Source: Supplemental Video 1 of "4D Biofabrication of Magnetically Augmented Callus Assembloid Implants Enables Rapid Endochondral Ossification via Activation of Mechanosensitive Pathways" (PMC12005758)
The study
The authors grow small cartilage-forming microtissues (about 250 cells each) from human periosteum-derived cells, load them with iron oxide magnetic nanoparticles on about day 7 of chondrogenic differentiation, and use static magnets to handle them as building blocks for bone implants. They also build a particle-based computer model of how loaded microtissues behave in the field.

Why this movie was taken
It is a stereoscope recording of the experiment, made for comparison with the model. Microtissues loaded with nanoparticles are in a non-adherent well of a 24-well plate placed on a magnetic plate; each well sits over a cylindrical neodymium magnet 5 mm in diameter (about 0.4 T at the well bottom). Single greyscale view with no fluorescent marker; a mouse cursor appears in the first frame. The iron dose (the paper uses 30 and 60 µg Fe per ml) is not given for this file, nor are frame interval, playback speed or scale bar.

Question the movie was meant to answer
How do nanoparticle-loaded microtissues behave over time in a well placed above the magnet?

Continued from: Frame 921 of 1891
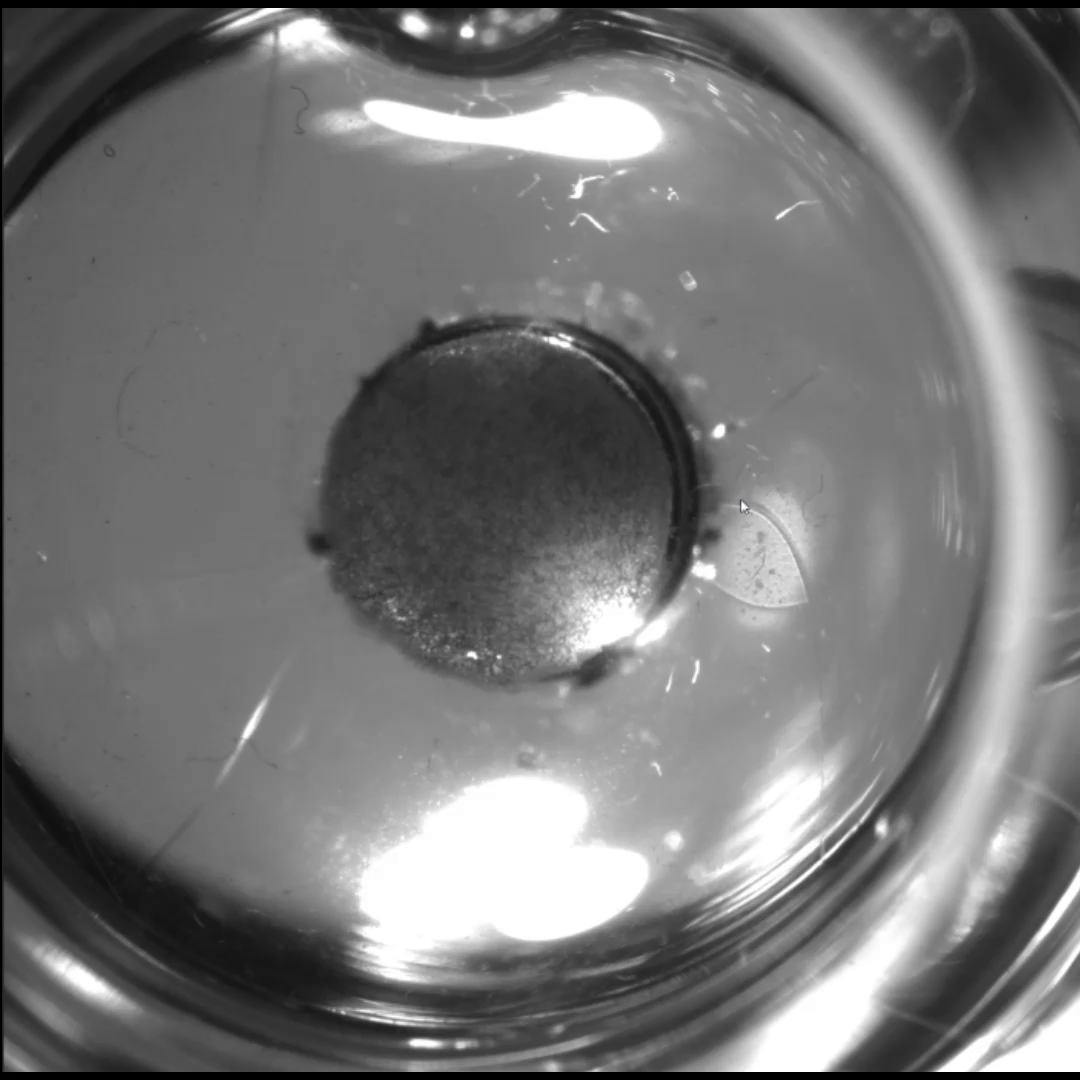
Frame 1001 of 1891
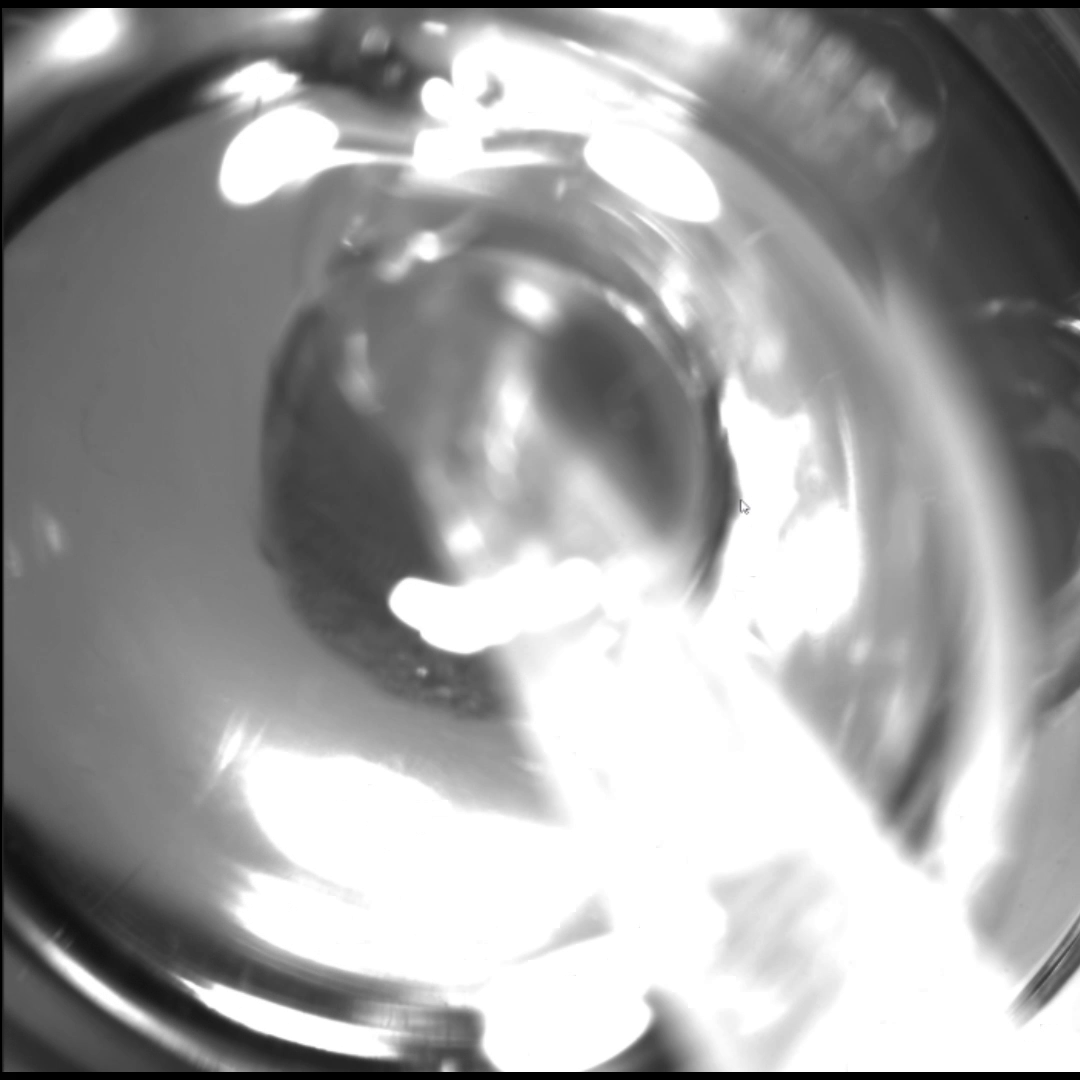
The microtissue sheet stayed magnetically held and essentially unchanged up to about frame 988: its outline kept its place on the magnet, and no tissues arrived or left. A small nudge of the plate near frame 960 moved the sheet and floor together by less than 0.1 mm, with almost no slip against the magnet. Any further settling is too small to detect over this interval.

The experimenter then brings a translucent tool, probably a pipette tip, into the well over the sheet, perhaps to remove or add medium or to test how firmly the tissues are held. This is a new mechanical load: fluid flow or contact could shear beads loose if it exceeded magnetic pull, friction and any early adhesion. So far, no beads are visibly scattered across the unobstructed floor, and grains persist along the exposed edge, so at least that part remains gathered. The sheet's apparent widening is probably refraction by the disturbed liquid surface rather than tissue spreading, and blur prevents judging the covered centre.

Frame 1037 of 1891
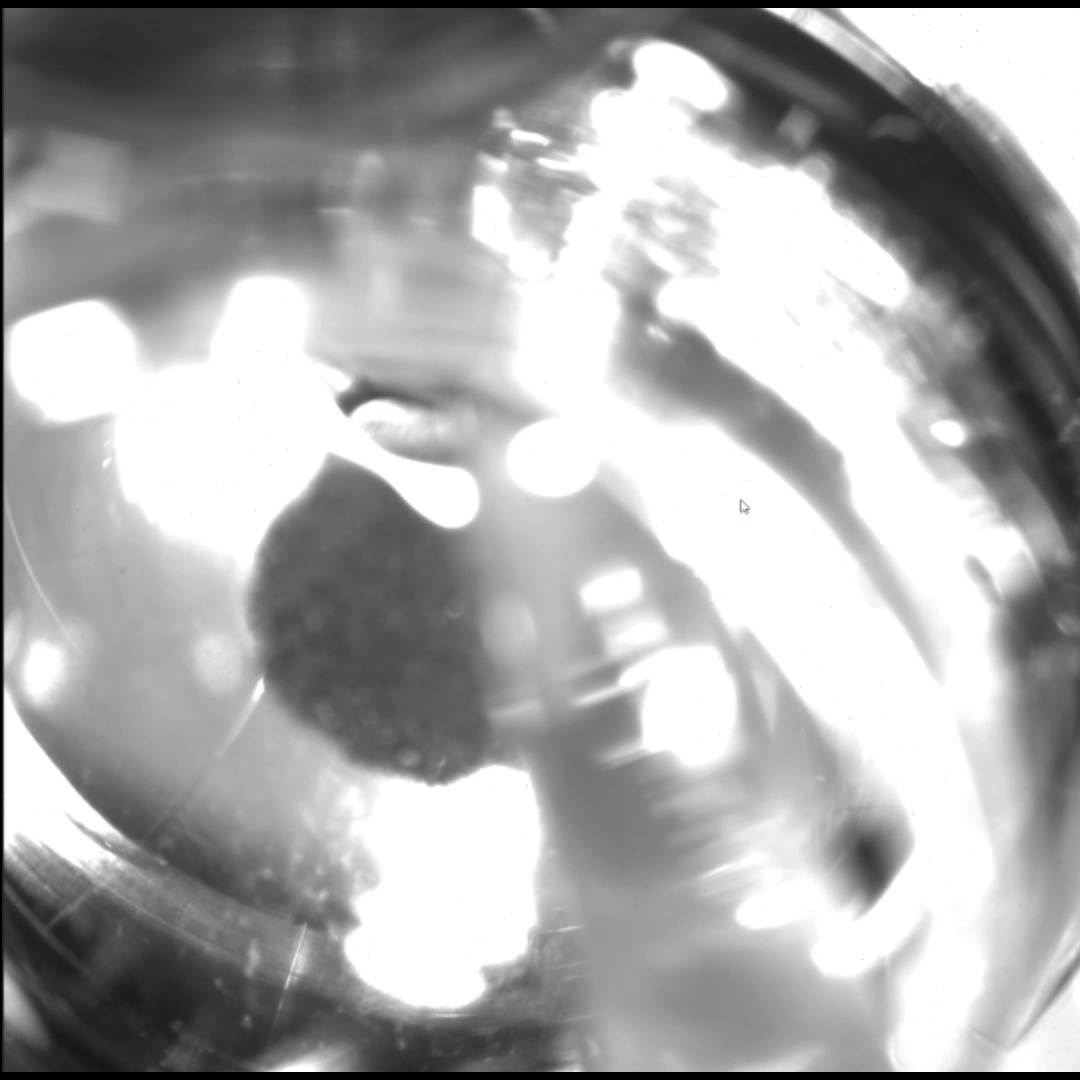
The captured microtissues are still held together while the tool stays in the well and disturbs the liquid. The uncovered part of the sheet keeps a dense, continuous, granular texture, and its free edge ends in closely fitted single beads. I see no plume of beads streaming toward the tool and no clear gap opening in the exposed part. There, magnetic pull plus contact between beads, perhaps helped by early adhesion, withstands whatever flow or contact the tool is applying. The tissues remain separate beads, so this resistance does not require fusion.

The reflections change shape rapidly around the tool, which suggests that the liquid surface is being reshaped, probably by medium being withdrawn or added; the direction of flow is not visible. Around frame 1025 dark arcs of the magnet's rim show beyond the sheet, which lies toward one side of them. The plate has therefore probably been shifted or tilted with the sheet riding on the floor; parallax and refraction exaggerate the offset, so it does not show the tissues migrating. Pale specks beyond the edge could be droplets, plate texture or loose beads, and the covered half cannot be judged.

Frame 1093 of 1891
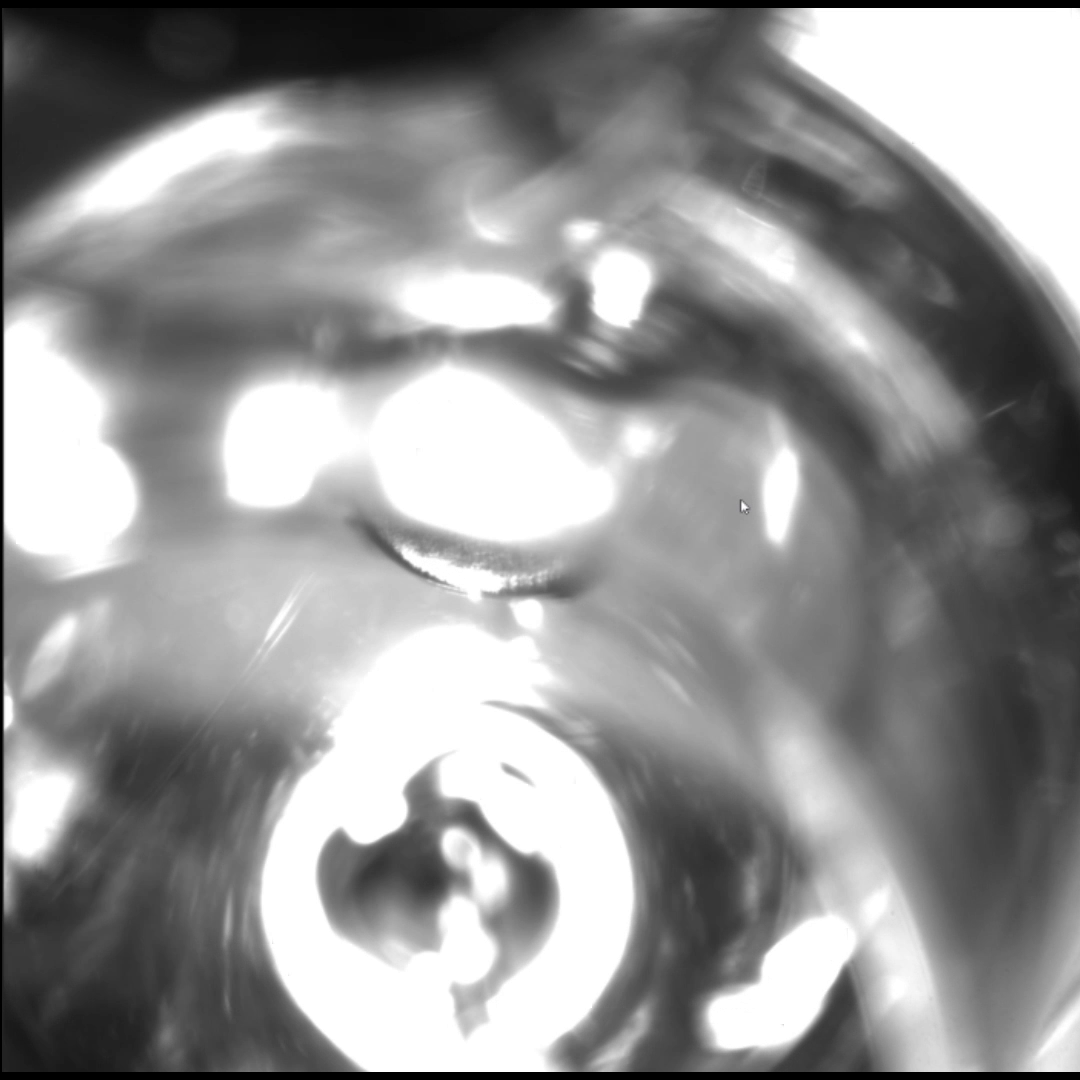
The microtissue sheet comes through the first handling as one body, then is abruptly lost from view. Once the tool no longer covers it, by about frame 1057, the whole disc is visible. It is continuous and dark, with fitted beads along its edge and no obvious gap or trail, up to about frame 1081. It probably lies off-centre: around frame 1057 a strip of bare, speckled magnet and dark rim shows beside it, so the well floor seems to have carried it as the plate was moved, although parallax and refraction exaggerate this. Magnetic pull and bead contact, perhaps with early adhesion, therefore resisted that disturbance without visible fusion.

By frame 1085, within about four frames, the disc is gone, and plain well floor shows where part of it lay. A thin crescent of the magnet's brightly lit rim appears, with a rim knob seen before capture and no tissue sheet covering it. The tissues have probably been lifted off by suction or a jet from the tool, though the act itself is not visible. A bright ring with a dark centre suggests a sharply curved liquid surface, so some tissue could be hidden by glare or distortion. Tissue collapse or fusion within so few frames is implausible.

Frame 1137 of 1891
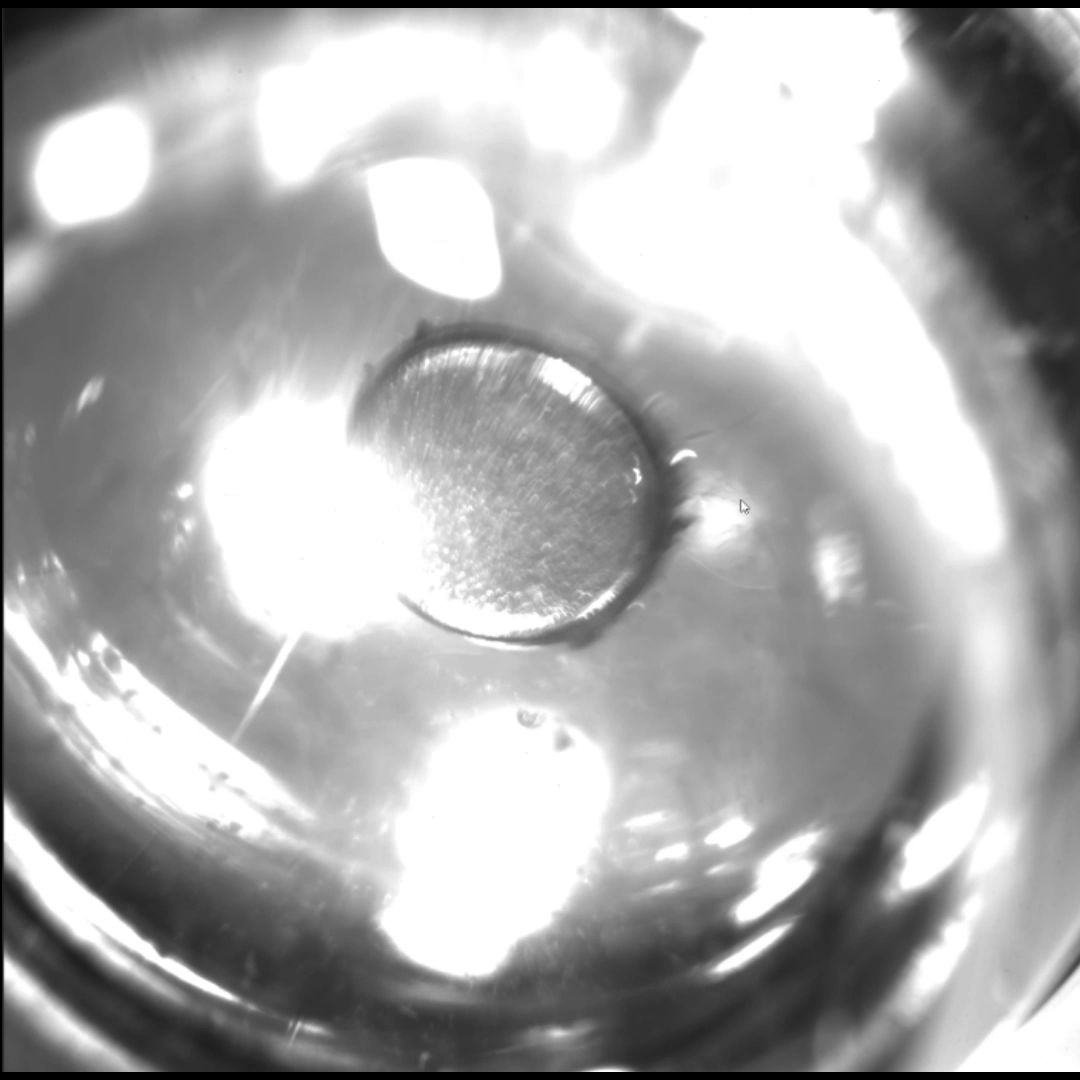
The magnet's face is now largely bare: the microtissue sheet no longer covers it. The thin crescent reopens through a half-disc to a nearly round disc as the bright ring slides away, mostly between about frames 1113 and 1137, so the changing view is probably caused by the curved liquid surface. What it uncovers is a pale, finely streaked surface with a bright lit edge and no honeycomb of beads, as expected for metal. The small knobs around the rim match those seen before the first capture, so they are probably fixed to the magnet rather than trapped tissue.

The tissues are not lying elsewhere on the visible floor either; two dark specks away from the rim could be loose beads or bubbles. Hundreds of tissues therefore left the sheet during handling. They are probably in the pipette, or suspended where motion, glare and poor focus hide them. Either way, the magnetic hold and any early adhesion did not keep the sheet on the floor against this handling. Glare still hides part of the edge, so a few remaining beads cannot be excluded.

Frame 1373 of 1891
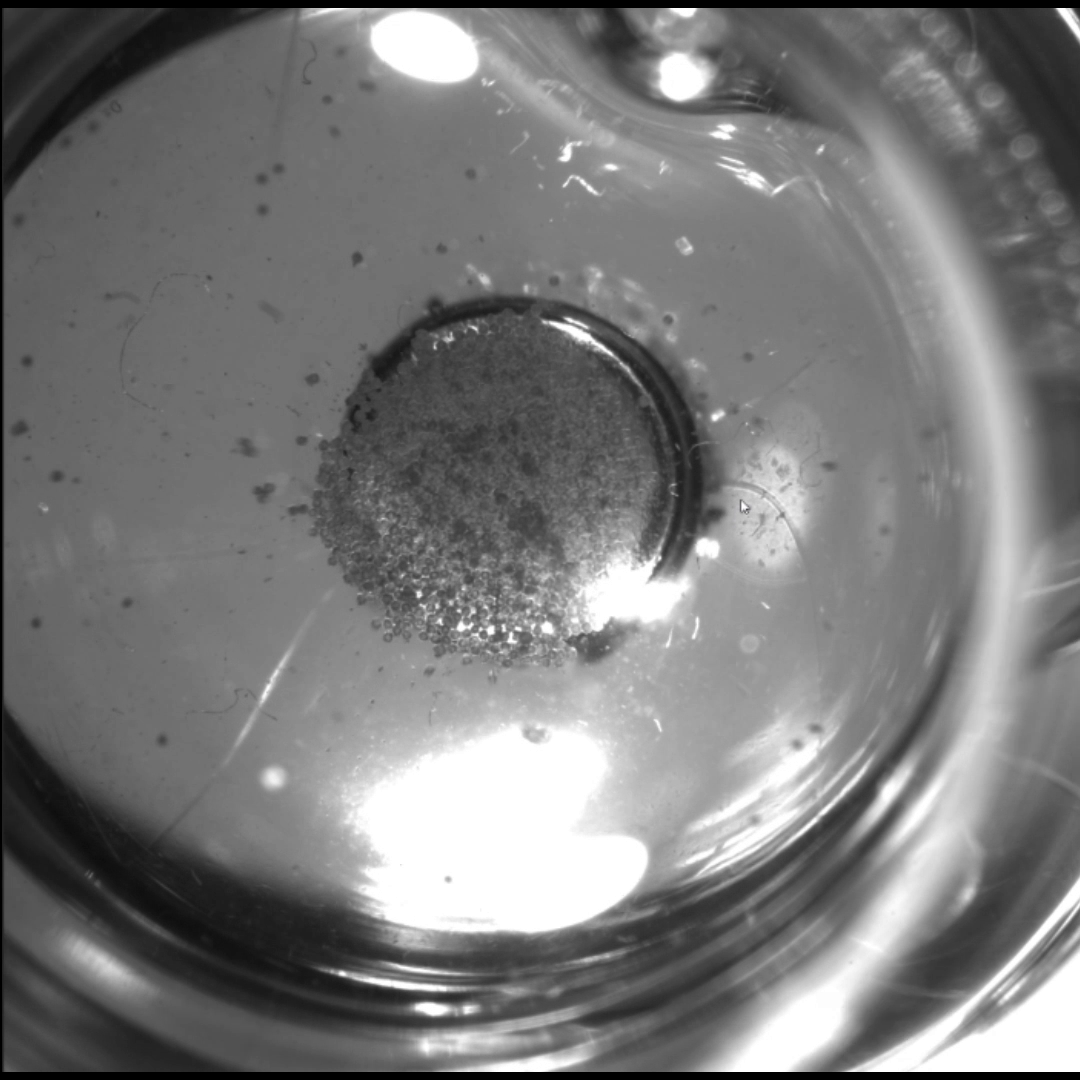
The magnet is capturing microtissues a second time, after handling put many separate tissues back into the well. They appear between about frames 1141 and 1149. Until about frame 1190 many are out of focus or drawn into streaks that run around the magnet more than toward it, so they are probably suspended in liquid still swirling from the handling. By about frames 1265–1325 the remaining streaks point mainly inward, so magnetic pull has taken over as the swirl fades. Tissues on the clear floor halve in roughly 150 frames, against about 20 in the first capture. Suspension and swirl could slow capture, but a different playback speed cannot be excluded.

Over the magnet, a granular layer starts lopsided, leaving part of the face bare at first. It then thickens into a sheet that spills past the rim on one side as closely packed round beads. Later arrivals probably stop against earlier ones; darker patches may be a second layer. If these are the original tissues resuspended, most had not fused irreversibly. Small clumps of two to about five beads do travel together, so some had probably stuck, either in the sheet or earlier in culture. A fresh batch cannot be excluded.

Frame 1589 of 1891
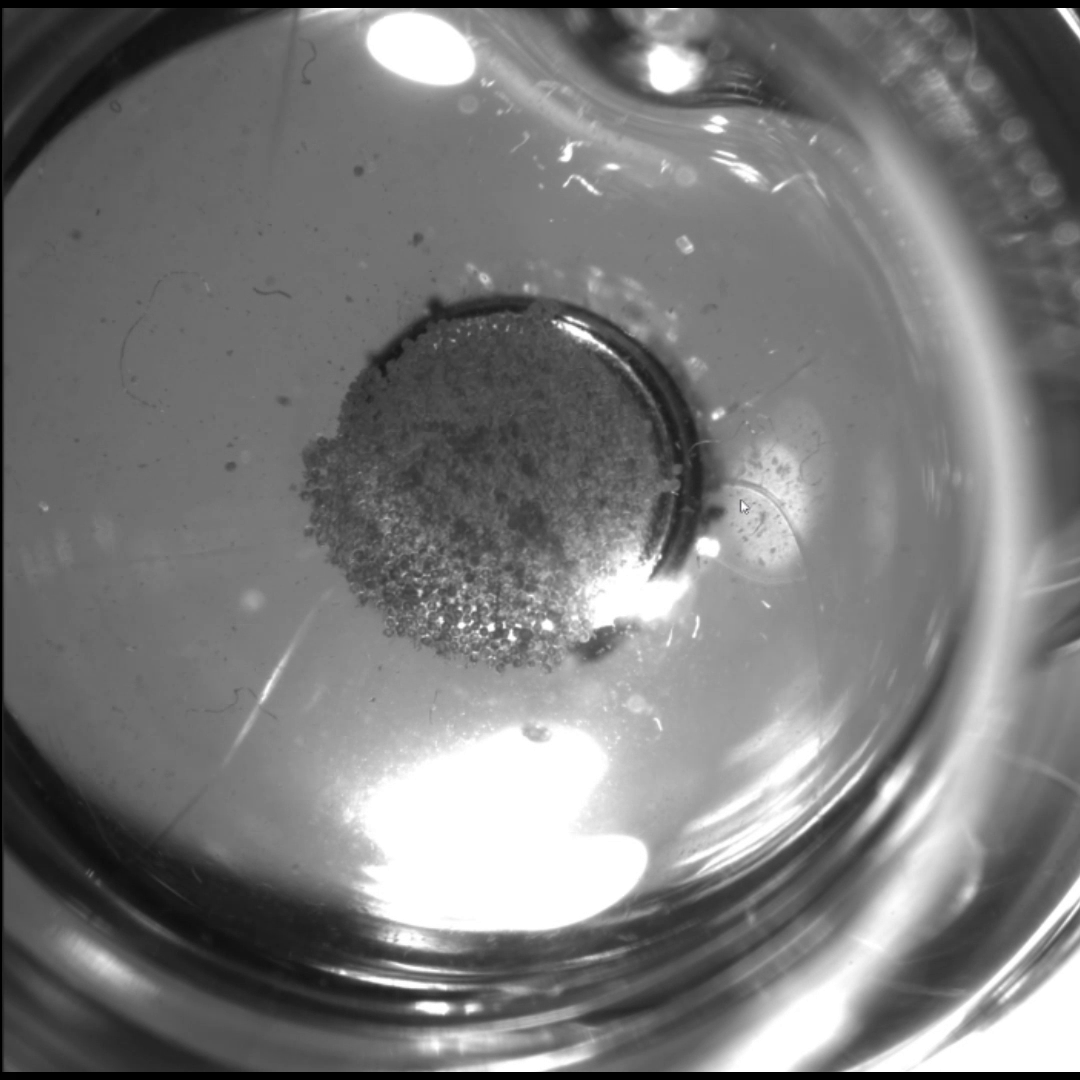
The magnet has nearly finished its second capture. The few dozen stragglers, mostly on the floor away from the glare, thin out steadily as they drift in, and only about half a dozen separate specks remain. Like the first capture, this ends in a slow tail, as expected when tissues starting far out feel a weak pull. If these are the original tissues, handling did not strip most of them of enough iron to respond.

Late arrivals lodge on the side they came from: a lump of beads now bulges past the rim there, and small gaps along that edge have filled. They probably stop against tissues already in place, because contact and friction keep them from spreading evenly around the magnet. Some of the overhang could be oblique viewing through the well floor, or a well not quite centred on its magnet.

The beads stay round and separate along the lit edge, and the darker patches keep their places, so the sheet is packing and locking rather than visibly fusing.

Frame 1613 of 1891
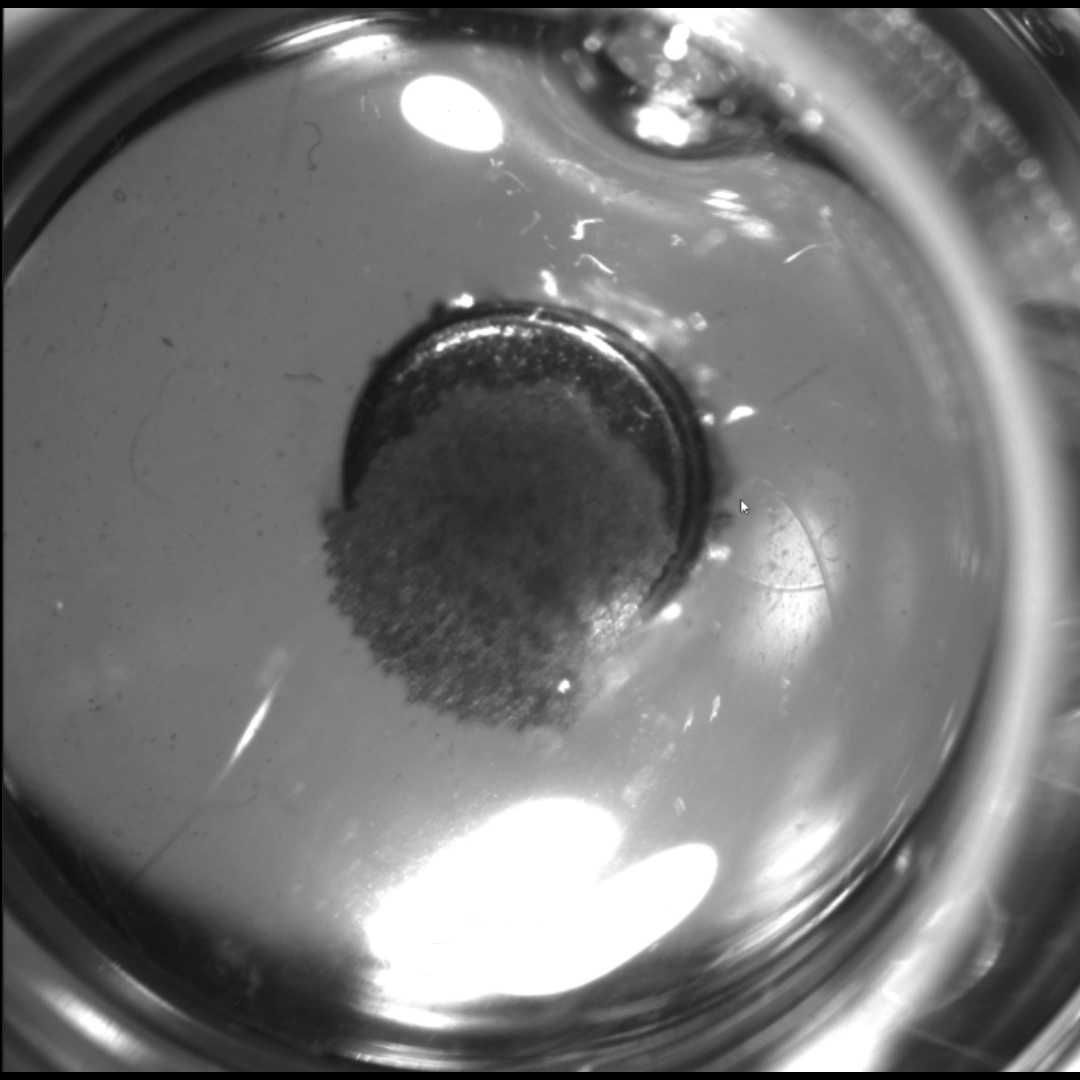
The captured microtissues now move as a single body with the well while the magnet stays behind. The experimenter appears to shift, tilt or lift the plate. Marks on the well and the sheet move the same way, by very roughly 0.9 mm against the 5 mm magnet. This uncovers a dark, speckled crescent of the magnet's face and carries the opposite edge farther past the rim. The movement begins at once and comes in steps, around frames 1593, 1601 and 1613, with pauses between, so it follows handling rather than steady magnetic migration. The first step alone carries the sheet about 0.4 mm off the magnet.

The sheet keeps its outline, and no plume of beads breaks away. The downward pull probably presses the beads onto the floor, so over these few frames friction and bead contact outweigh the sideways pull back to centre. Early adhesion could help, but the knobbly edge still shows separate beads, so fusion is not needed. If the plate was lifted or tilted, parallax would exaggerate the offset.

